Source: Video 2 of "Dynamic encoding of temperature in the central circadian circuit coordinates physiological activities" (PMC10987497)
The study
The authors image calcium in circadian clock neurons of living, head-fixed adult Drosophila by two-photon microscopy while a Peltier-driven metal plate changes the temperature of the saline and air around the fly. They ask how clock neurons respond to temperature and how this relates to activity and sleep.

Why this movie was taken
It is the heating trial (22 to 30 °C in the text), with walking recorded at the same time; the text cites it for heating at night. Top left: webcam view of the air-supported ball the fly walks on. Top right: pseudocoloured GCaMP6s signal (calcium sensor, brighter when calcium rises; warmer colours mean stronger signal), with the temperature trace below. The matching figure uses Clk856-GAL4 > UAS-GCaMP6s, which labels many dorsal clock neurons, and its arrows mark DN1a neurons; the arrows here are probably the same. Bottom: traces labelled velocity and DN1a > GCaMP. Red parts of the traces appear to mark heating. Playback speed, time scale and scale bar are not given; the printed date is not a clock.

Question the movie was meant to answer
Does calcium in the labelled clock neurons change when temperature is changed, in which cells, and does walking change too?

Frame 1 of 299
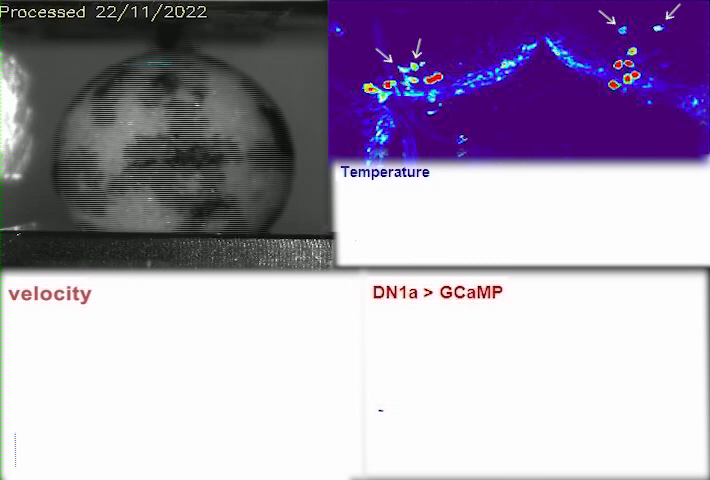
The fly's dorsal clock neurons are near baseline here, before any temperature response can be read. These cells belong to a network of roughly 150 or more neurons that combines a molecular clock in each cell with light and temperature input to time activity and sleep. GCaMP6s, probably driven by Clk856-GAL4, reports their calcium, which rises as neurons fire.

A group of cell bodies sits in each hemisphere, and labelled neurites run from both sides toward the dorsal midline. Two cells per side are arrowed, matching the two DN1a neurons per hemisphere known from other work. Most arrowed cells are dim, while several neighbours, perhaps DN1p cells, glow strongly. Expression level and focal depth also affect brightness, so this need not mean the neighbours are more active.

In other studies, thermosensory pathways from the antennae reach clock neurons, including cold-sensitive input to DN1a. The heating trial asks whether warming raises or lowers DN1a calcium, whether neighbouring cells share the response, and whether walking changes with it.

The calcium trace has only just begun, and no heating is marked. Interlace combing across the ball's pattern hints that it is turning, but one frame cannot establish whether the fly is walking.

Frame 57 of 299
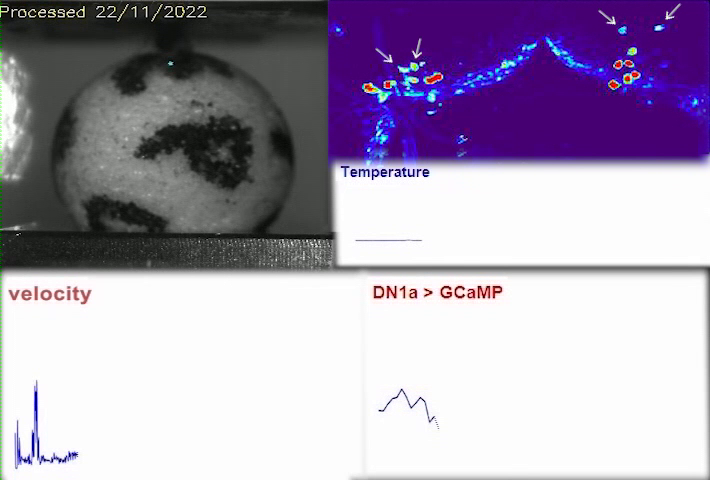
The DN1a neurons show a large calcium transient before any heating, while the temperature trace stays flat. All four arrowed cells brighten together at about frame 10; the pair nested among other cell bodies reaches the top of the display scale by frame 25, while the set-apart pair climbs only part way, and all four are dim again by frame 57. The averaged trace climbs, peaks just after the fly's largest burst of walking, then falls below its starting level after a smaller rebound. The strongest neighbours stay near the display ceiling, which could hide changes in them.

The fly walks in two bouts, confirming the earlier hint from the ball, then stops and stays still. The late, small creep in velocity is probably tracking noise, since the ball does not visibly turn.

The calcium rise precedes the largest burst but follows the first, smaller bout, so arousal or movement-related input to DN1a could explain it. The trace's rebound comes while the fly is still and has no clear match in the cells, so it may be noise. The neurites do not shift or brighten with the cells, which argues against brain motion. Because spontaneous events can already take the nested pair to the ceiling, a heating response must stand out by its height in the trace and by its duration.

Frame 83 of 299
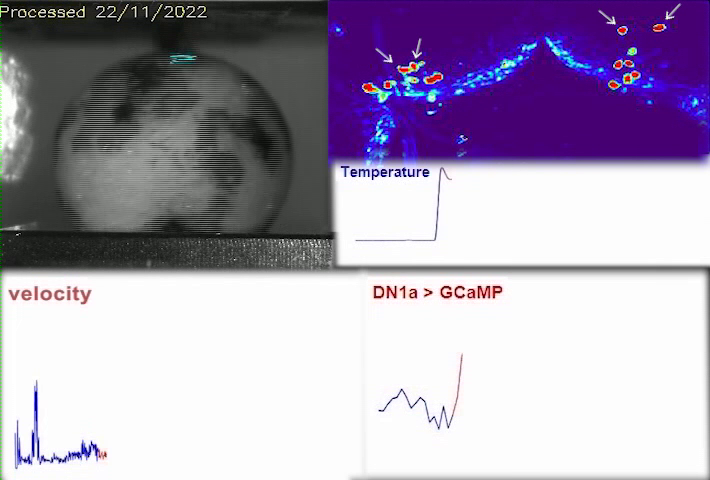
Heating excites the DN1a neurons: their calcium reverses its earlier decline and climbs beyond the earlier peak. Temperature jumps, overshoots and begins to settle; one outer DN1a brightens during the ramp, and soon all four arrowed cells reach the top of the scale. Their staggered onset may reflect differences in input or sensor level.

A mid-intensity neighbour just below the set-apart pair holds steady, which argues against a focus shift or general warming of the sensor as the cause. The neurites toward the midline do brighten slightly on both sides, starting with the ramp, so the response may reach the processes of DN1a or of other labelled clock neurons. The other bright neighbours were already near the display ceiling, so their responses cannot be judged.

In other work, DN1a neurons are excited by warmth and inhibited by cold (PMC12361518), with cold-sensing projection neurons thought to supply the inhibition, so warming probably lifts it, perhaps with added excitation from heat-sensing pathways.

The ball stays still while the calcium rise begins and turns only later, so walking did not trigger the rise. The fly now moves, although velocity shows no burst yet; heat could drive walking independently of DN1a.

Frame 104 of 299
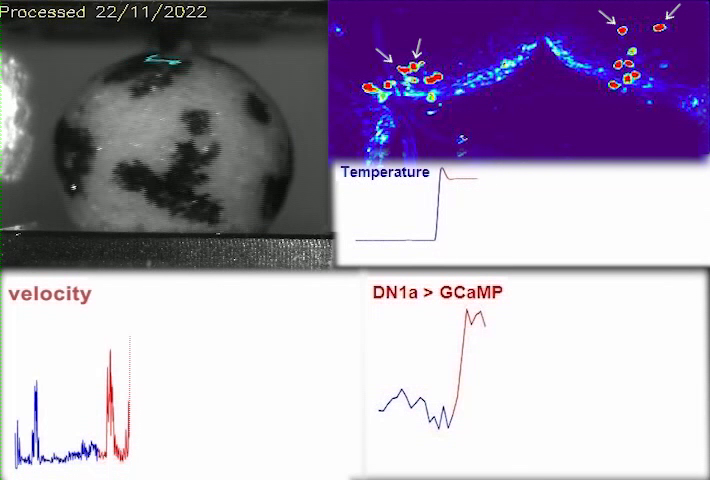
The DN1a neurons now hold high calcium instead of returning to baseline. Their trace peaks as temperature settles from its overshoot, then fluctuates slightly lower but still well above every pre-heating value. Temperature is now steady, so the cells seem to report warmth itself and not only the rate of warming. Sustained release from cold-driven inhibition could produce this, though with no time scale, slow GCaMP6s decay or a lingering response to the ramp may contribute. All four arrowed cells stay at the display ceiling, so the trace is the better guide to these small changes.

A second element joins: an unarrowed round spot, probably a cell body, where the nested pair's neurites turn toward the midline, brightens only after the arrowed cells have reached their ceiling. It may be another warmth-activated clock neuron with weaker or less direct input.

The fly makes a walking burst larger than any before heating, pauses with the ball motionless, then walks again. DN1a calcium peaks around the first burst but stays high through the pause, so ongoing walking is not needed to maintain it. Warmth probably promotes these intermittent bouts, but one trial cannot show that DN1a drives them.

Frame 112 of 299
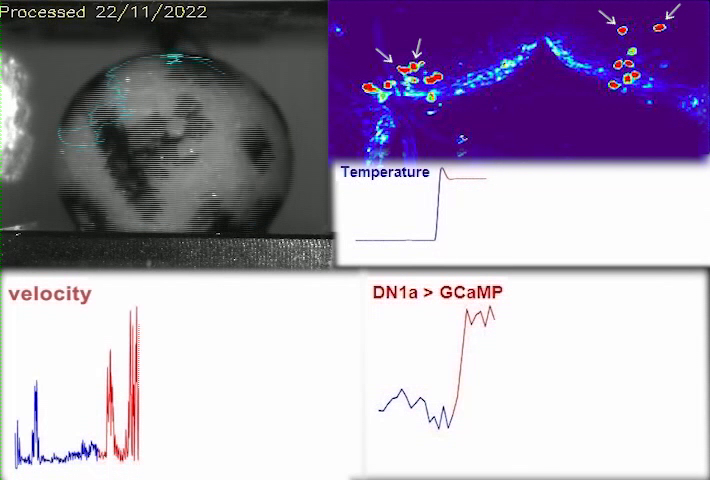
Warmth now keeps the fly in a strongly active state while its DN1a neurons hold their raised calcium. The fly turns the ball vigorously, and velocity shows several closely spaced bursts, taller than any earlier one. Temperature stays flat, so this second, stronger episode is not a reaction to the ramp. It probably reflects a lasting rise in arousal or heat avoidance.

DN1a calcium dips and rebounds to about its first peak, with swings no larger than those before heating. This recovery weakens the earlier idea that slow GCaMP6s decay explains the plateau, and favours continued input or firing in steady warmth.

The much faster walking brings no matching step in DN1a calcium, so these neurons do not simply encode speed, although a saturating sensor could hide a further rise. They may set a permissive state for activity, with other circuits timing each bout, but heat could also act on walking through separate pathways.

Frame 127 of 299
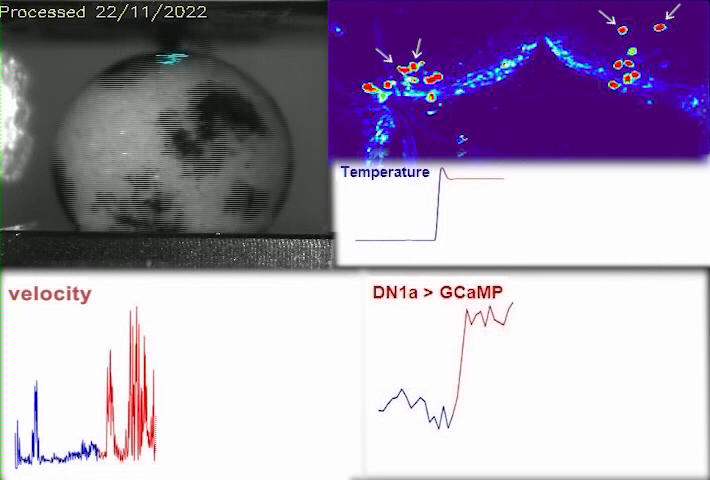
Steady warmth keeps DN1a calcium high and the fly intermittently active, but its walking bursts are becoming weaker. The fly runs hard, all but stops, then sets off again, with each new velocity peak lower than the last. Temperature stays flat, so this decline probably reflects waning arousal, adaptation or fatigue.

DN1a calcium sags a little, then climbs to its highest value so far, slightly above the first heated peak. This argues against rapid adaptation of these cells to warmth, even as walking eases. The arrowed cells remain at the display ceiling, so only the trace reveals the swing.

The sag begins while the fly is still running and reaches its low near the pause; the climb comes at about the time walking resumes. Arousal or movement feedback might add a small modulation to a warmth-driven plateau, but the swing is smaller than the pre-heating fluctuations and the order at restart cannot be resolved, so coincidence remains possible.

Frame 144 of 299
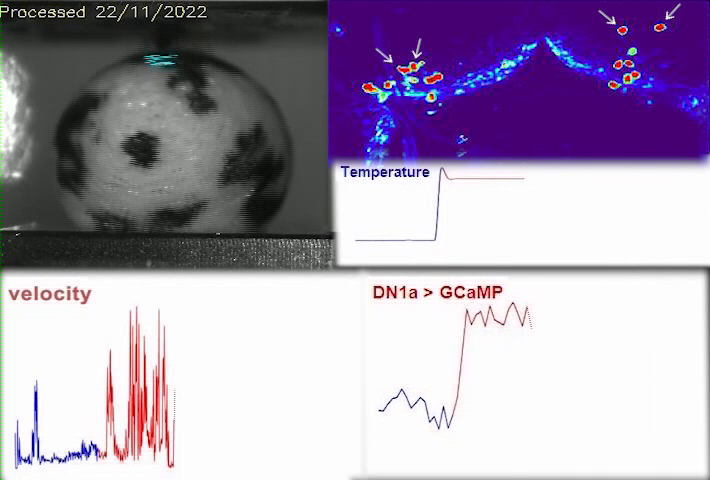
Steady warmth still holds DN1a calcium high, and the fly remains able to run hard, stop and restart. Its bursts regain nearly the height of the strongest earlier ones, so the previous note was wrong to read them as progressively weakening; fatigue or adaptation of walking is not yet evident. The fly then stands still, with the ball's pattern unchanged and velocity at its lowest since heating began, before walking again.

DN1a calcium falls while the fly is still running, rebounds about when it stops and stands motionless, then dips again as walking resumes. This reverses the last apparent pairing of rising calcium with restarting, and so weakens the idea that movement feedback or arousal drives these swings. They more likely reflect spontaneous firing, fluctuating input or measurement noise around a warmth-sustained plateau; the lows remain far above every pre-heating value. Bout timing is probably set by other circuits, with any DN1a influence on walking slower or permissive.

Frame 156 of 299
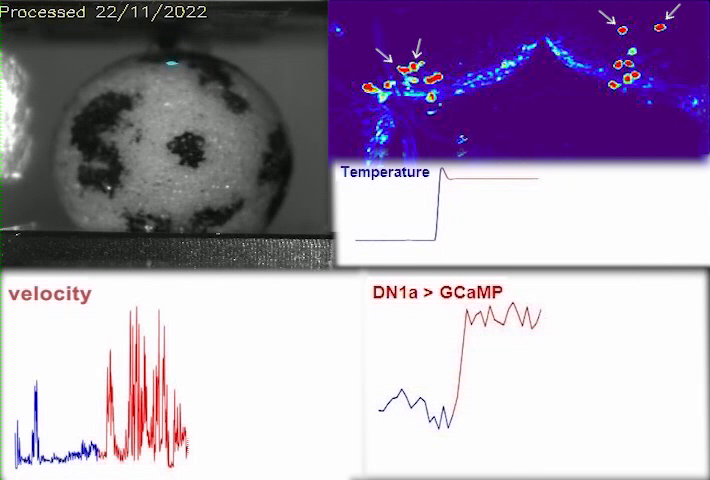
Warmth keeps DN1a calcium high while the fly's latest walking bout runs down. The restarted walk peaks at only about half the height of the strongest bursts, close to the largest one before heating. The ball then slows and stops, its pattern holding still through the end of the interval. Velocity nevertheless stays above its recent floor, probably from tracking noise or imperfect alignment with the video. The high-speed episode has ended for now, but earlier lulls were followed by strong bursts, so this need not mean adaptation or fatigue.

DN1a calcium bottoms out as walking ends, then climbs back to near its first heated peak while the ball is still and temperature is flat. This is the second rebound during stillness, further evidence that movement does not sustain the plateau. Walking might slightly suppress these neurons, but the earlier climb near a restart argues against a consistent inverse link; fluctuating input or noise remains likelier.

The arrowed cells stay at the display ceiling, but the neurites fade in both hemispheres, and so do the mid-level neighbour below the set-apart pair and a bright neighbour of the nested pair. Some clock neurons may slowly lose activity in warmth while DN1a does not. So wide a fade could also be a slow focus change or bleaching, to which saturated cells would be blind.

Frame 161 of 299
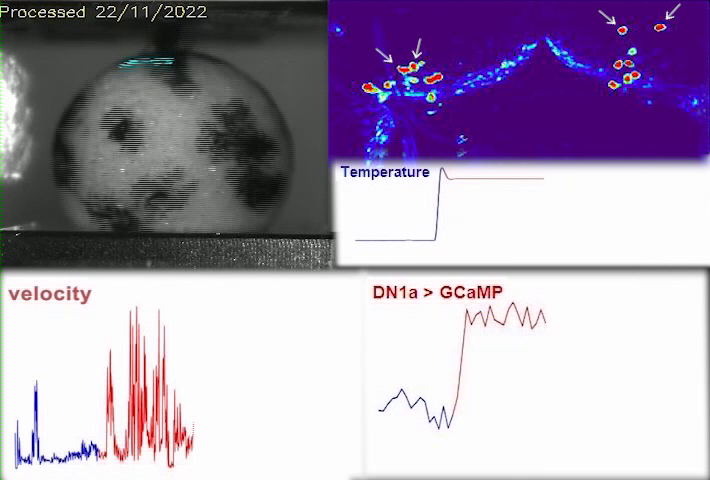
Steady warmth keeps the fly easily roused: after its pause, it abruptly starts walking again, although temperature has not changed. The ball stays still for most of the interval, then its pattern shifts and blurs with interlacing as it turns quickly. Velocity shows only a modest upturn so far, so this may be the start of a bout, not yet a return to the strongest running. The sudden start fits an internally timed switch between rest and walking, probably made by motor or arousal circuits on a background of warmth.

DN1a calcium slips to near the lower edge of its heated plateau, still far above every pre-heating value. The drop is drawn while the ball is still, so walking is unlikely to have caused it, further weakening the idea that movement suppresses these cells. A DN1a dip that helps trigger walking is conceivable, but similar dips have come as walking ended, and the sparse calcium trace may not align exactly with the video.

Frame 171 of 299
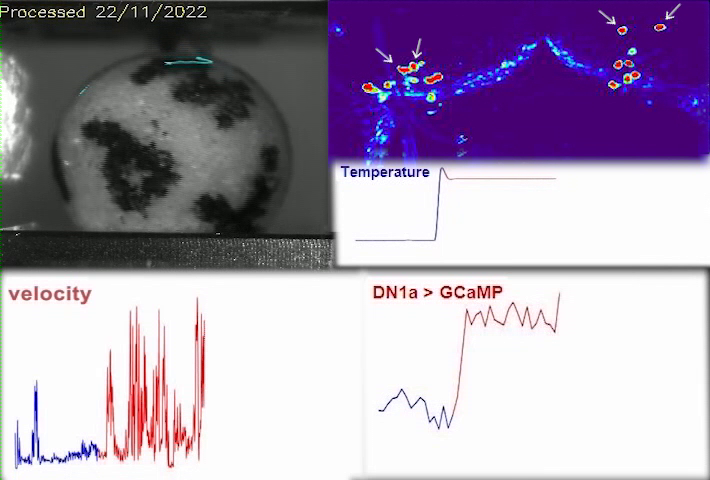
Steady warmth still lets the fly reach full running drive: the restart becomes its tallest velocity burst so far, slightly above the earlier heated peaks. The ball spins, nearly halts, spins again, then looks sharp enough to suggest another slowing. The fly is therefore alternating short runs and pauses, and fatigue or adaptation to heat has not abolished strong bouts.

DN1a calcium keeps slipping as the running begins, reaching about the lowest point of its heated plateau, then jumps late in the episode to its highest value yet. Because the jump follows the burst, it cannot have launched it. Arousal or movement feedback might have added to the warmth-driven input, so that link deserves more weight than recent notes gave it. However, the rise rests on a single upstroke in a sparse trace, and earlier rebounds occurred during stillness. Sideways brain motion is an unlikely cause, since the neurites hold their position. Three arrowed cells remain at the display ceiling; the bright core of the outermost one shrinks as the trace slips and has not visibly regrown yet, so the cells support the dip better than the jump.

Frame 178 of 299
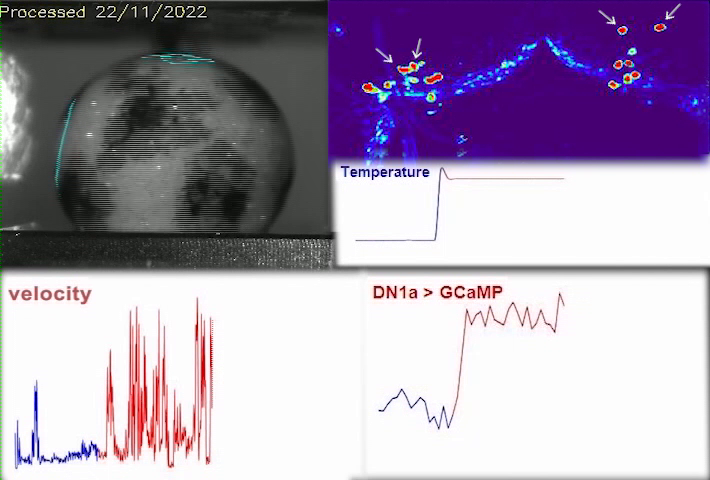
Steady warmth keeps the fly switching between complete rest and hard running, while its DN1a neurons stay within their raised calcium range. The slowing suggested earlier becomes a true pause, with the ball's pattern holding still and velocity falling to near its floor. The fly then sets off again, turning the ball fast enough to blur its pattern, and velocity rises to just below its tallest peak. Temperature is flat, so an internal motor or arousal switch probably times this restart.

DN1a calcium comes off its record high as the running resumes, but remains near its first heated peak. Vigorous running therefore brings no new calcium rise, so the previous note gave movement feedback and brain motion too much weight as causes of the jump. A delayed effect of the preceding bout is still possible given the sparse trace. High DN1a calcium during both rest and running fits a warmth-sustained state better than a signal for each bout.

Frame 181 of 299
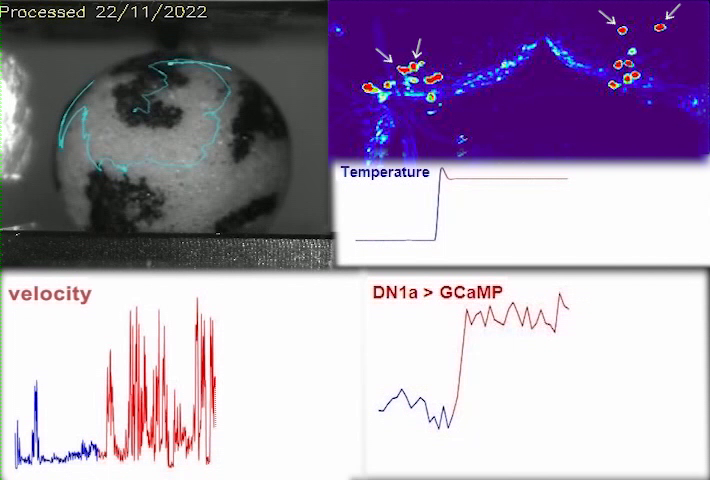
Steady warmth again fails to keep the fly running: it breaks off this hard bout abruptly. The ball is still turning fast enough to blur at first, then its pattern becomes sharp and stops shifting. Velocity drops from near its tallest peaks to mid-range but not yet to its floor, so the trace probably lags or is imperfectly aligned with the video. The stop may be only a brief pause, like those inside earlier bouts. With temperature flat, motor or arousal circuits probably ended the run.

DN1a calcium levels off near its first heated peak, its fall from the record high slowing as the fly goes from running to standing. With no matching step in calcium, this supports the view that warmth sets DN1a activity while other circuits time each stop and start. The calcium trace gains too little here to exclude a delayed change, and the arrowed cells remain at the display ceiling.

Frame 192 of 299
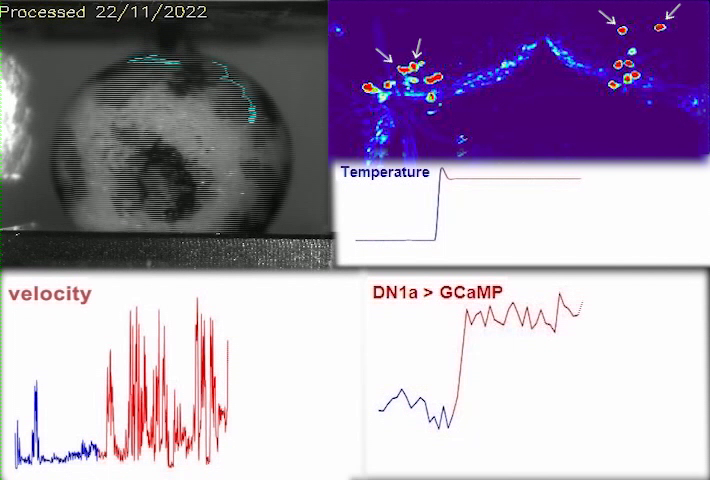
Steady warmth keeps the fly ready to run, and it now breaks a true pause with another sudden, vigorous bout. The ball's pattern stays fixed for most of the interval and its drawn path shrinks to a spot, then the ball spins fast enough to blur and swing a new face into view. Velocity leaps to about three-quarters of its tallest peak. Temperature is flat, so internal motor or arousal circuits probably timed the switch. During the pause velocity hovered at mid-range instead of its floor, so a brief lag alone does not explain the mismatch; misalignment or tracking noise may.

DN1a calcium eases to mid-plateau while the fly stands, then turns up to slightly above its first heated peak as running resumes. The upturn appears no earlier than the ball's movement, so there is no sign that it launched the bout. Movement or arousal feedback could add to warmth-driven activity, but the change is within the plateau's usual swings and earlier restarts came with falling calcium.

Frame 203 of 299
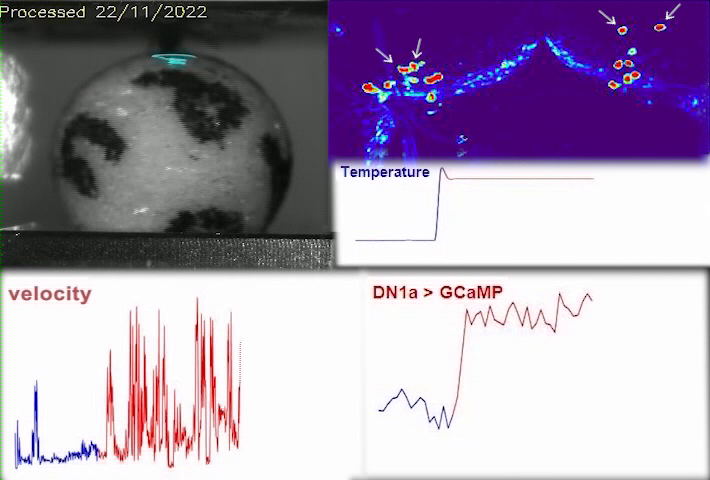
Steady warmth holds the DN1a neurons' averaged trace at the top of its raised range while the fly again switches between running and rest. The fly finishes its hard bout, which peaks just below its tallest, and stops completely, with the ball's pattern fixed. It then sets off abruptly, spinning the ball to blur; the sharp pattern at the end hints at another slowing. Temperature stays flat, so internal motor or arousal circuits probably time these switches.

DN1a calcium, already rising as the bout began, keeps climbing through the pause to about equal its record, then turns down slightly as running resumes. Ongoing movement therefore does not explain the climb, although a delayed effect of the bout is possible, since GCaMP6s is slow and the trace sparse. The earlier record also followed hard running, so such a carry-over deserves some weight, but earlier bouts passed without one. The trace shows no adaptation to warmth. The bright cores of the outermost arrowed cell and of one nested cell shrink slightly, however, so either not every DN1a follows the average or the trace and image are not exactly aligned.

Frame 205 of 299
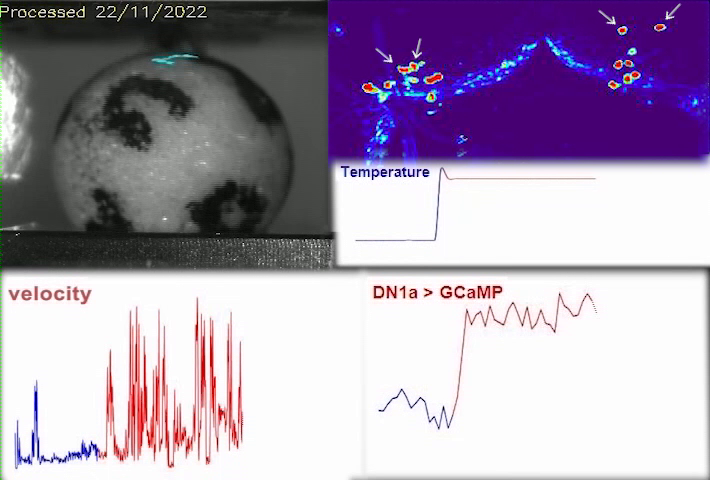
Steady warmth keeps the fly running, while DN1a calcium comes off its high without leaving the raised plateau. The ball's pattern shifts again and combs strongly, so the slowing suggested in the last note was at most momentary. The pattern then sharpens in a new position with only faint combing, as if the run is easing. Velocity peaks at about two-thirds of its tallest burst and falls well back, consistent with a short bout, although the trace may not align exactly with the video. Temperature is flat, so motor or arousal circuits probably set this bout's length.

DN1a calcium falls to just below its first heated peak as the fly runs, so this bout brings no immediate rise. A delayed carry-over remains possible, but the fall resembles earlier plateau swings and is too small to signal adaptation. It more likely reflects fluctuating firing or input, or noise, around the warmth-driven level.

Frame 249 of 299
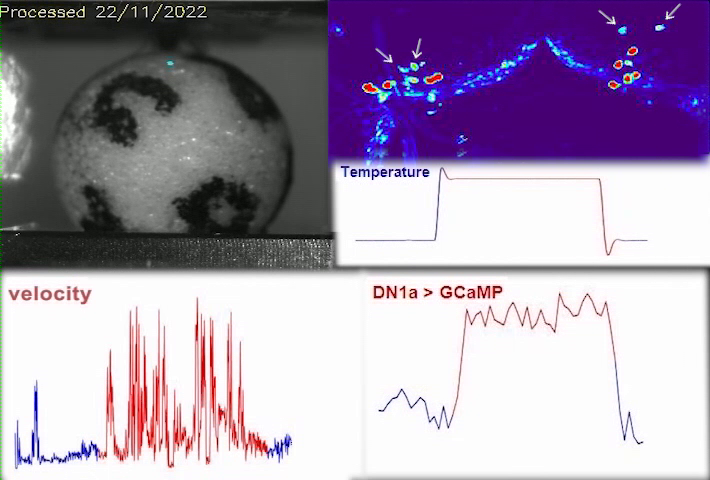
Cooling switches off the DN1a neurons' warmth-driven state. Temperature falls from about frame 209, undershoots and settles near its pre-heating level; all four arrowed cells dim together, passing half-way at about frame 216 in both hemispheres. Their trace makes a last small rebound, then plunges slightly below its pre-heating range and, after a brief rebound, is still there as the interval ends. The trace drops later than the cells in the image, so the two are not exactly aligned. This reversal shows that the plateau needed continued warmth. In other work, cold inhibits DN1a (PMC12361518), so returning inhibition probably drives the fall.

Other clock neurons separate into two groups. The neighbour just below the set-apart pair brightens from below mid-level to the ceiling, and a bright neighbour of the nested pair regains what it had lost in warmth. The spot that joined the heat response dims, as does another cell near the first neighbour, which had been at the ceiling even before heating. Opposite responses argue against focus loss or bleaching. In other work, cooling activates DN1p (PMC6960142), so the brightening cells may be DN1p, or cells released from inhibition. The neurites dim on both sides and partly recover, a shared change much smaller than that of the arrowed cells.

The fly stops around cooling onset, just as the arrowed cells begin to dim, so the order of the two cannot be resolved. Its ball then stays still longer than in any heated pause; DN1a silencing may help prevent restarts, but cooling could act separately. The late velocity creep is probably tracking noise.

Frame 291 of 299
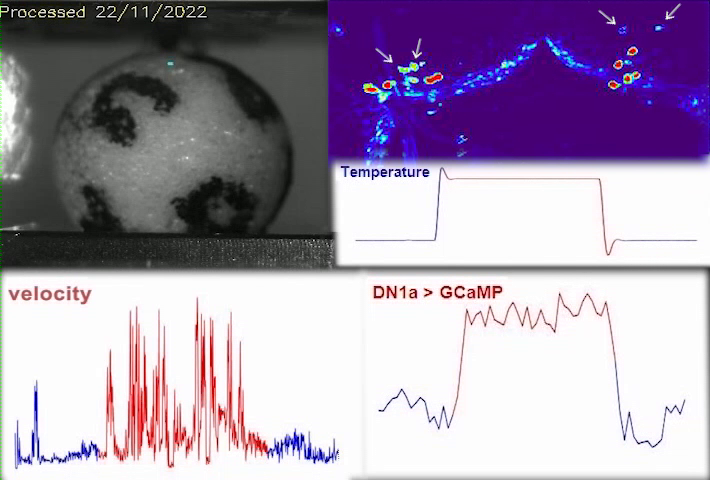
The DN1a neurons recover from their post-cooling trough, and their averaged calcium returns to its pre-heating range. Temperature is flat throughout, and their trace lingers at the bottom, steps up, then wavers within the old baseline. The dip outlasts the temperature undershoot, so inhibition triggered by rapid cooling may fade slowly, or the cells may need time to recover after prolonged firing.

The recovery is uneven: the arrowed pair nested among other cell bodies brightens, while the pair set apart in the other hemisphere dims further, below its level at the start. The averaged trace therefore hides a difference between sides. The nested pair's recovery argues against bleaching there, but bleaching or a slow focus change could add to the other pair's loss.

The unarrowed cells keep the pattern set by cooling. The neighbour below the set-apart pair stays bright, and the one that had been at the ceiling before heating stays dim, so the network has not simply returned to its starting state at the same temperature.

The fly never moves; the ball's pattern is fixed, and the low velocity hump that subsides is probably tracking noise. Baseline-level DN1a calcium is thus not enough to restart walking, consistent with warmth having promoted activity, though one trial cannot show that DN1a mediates it.

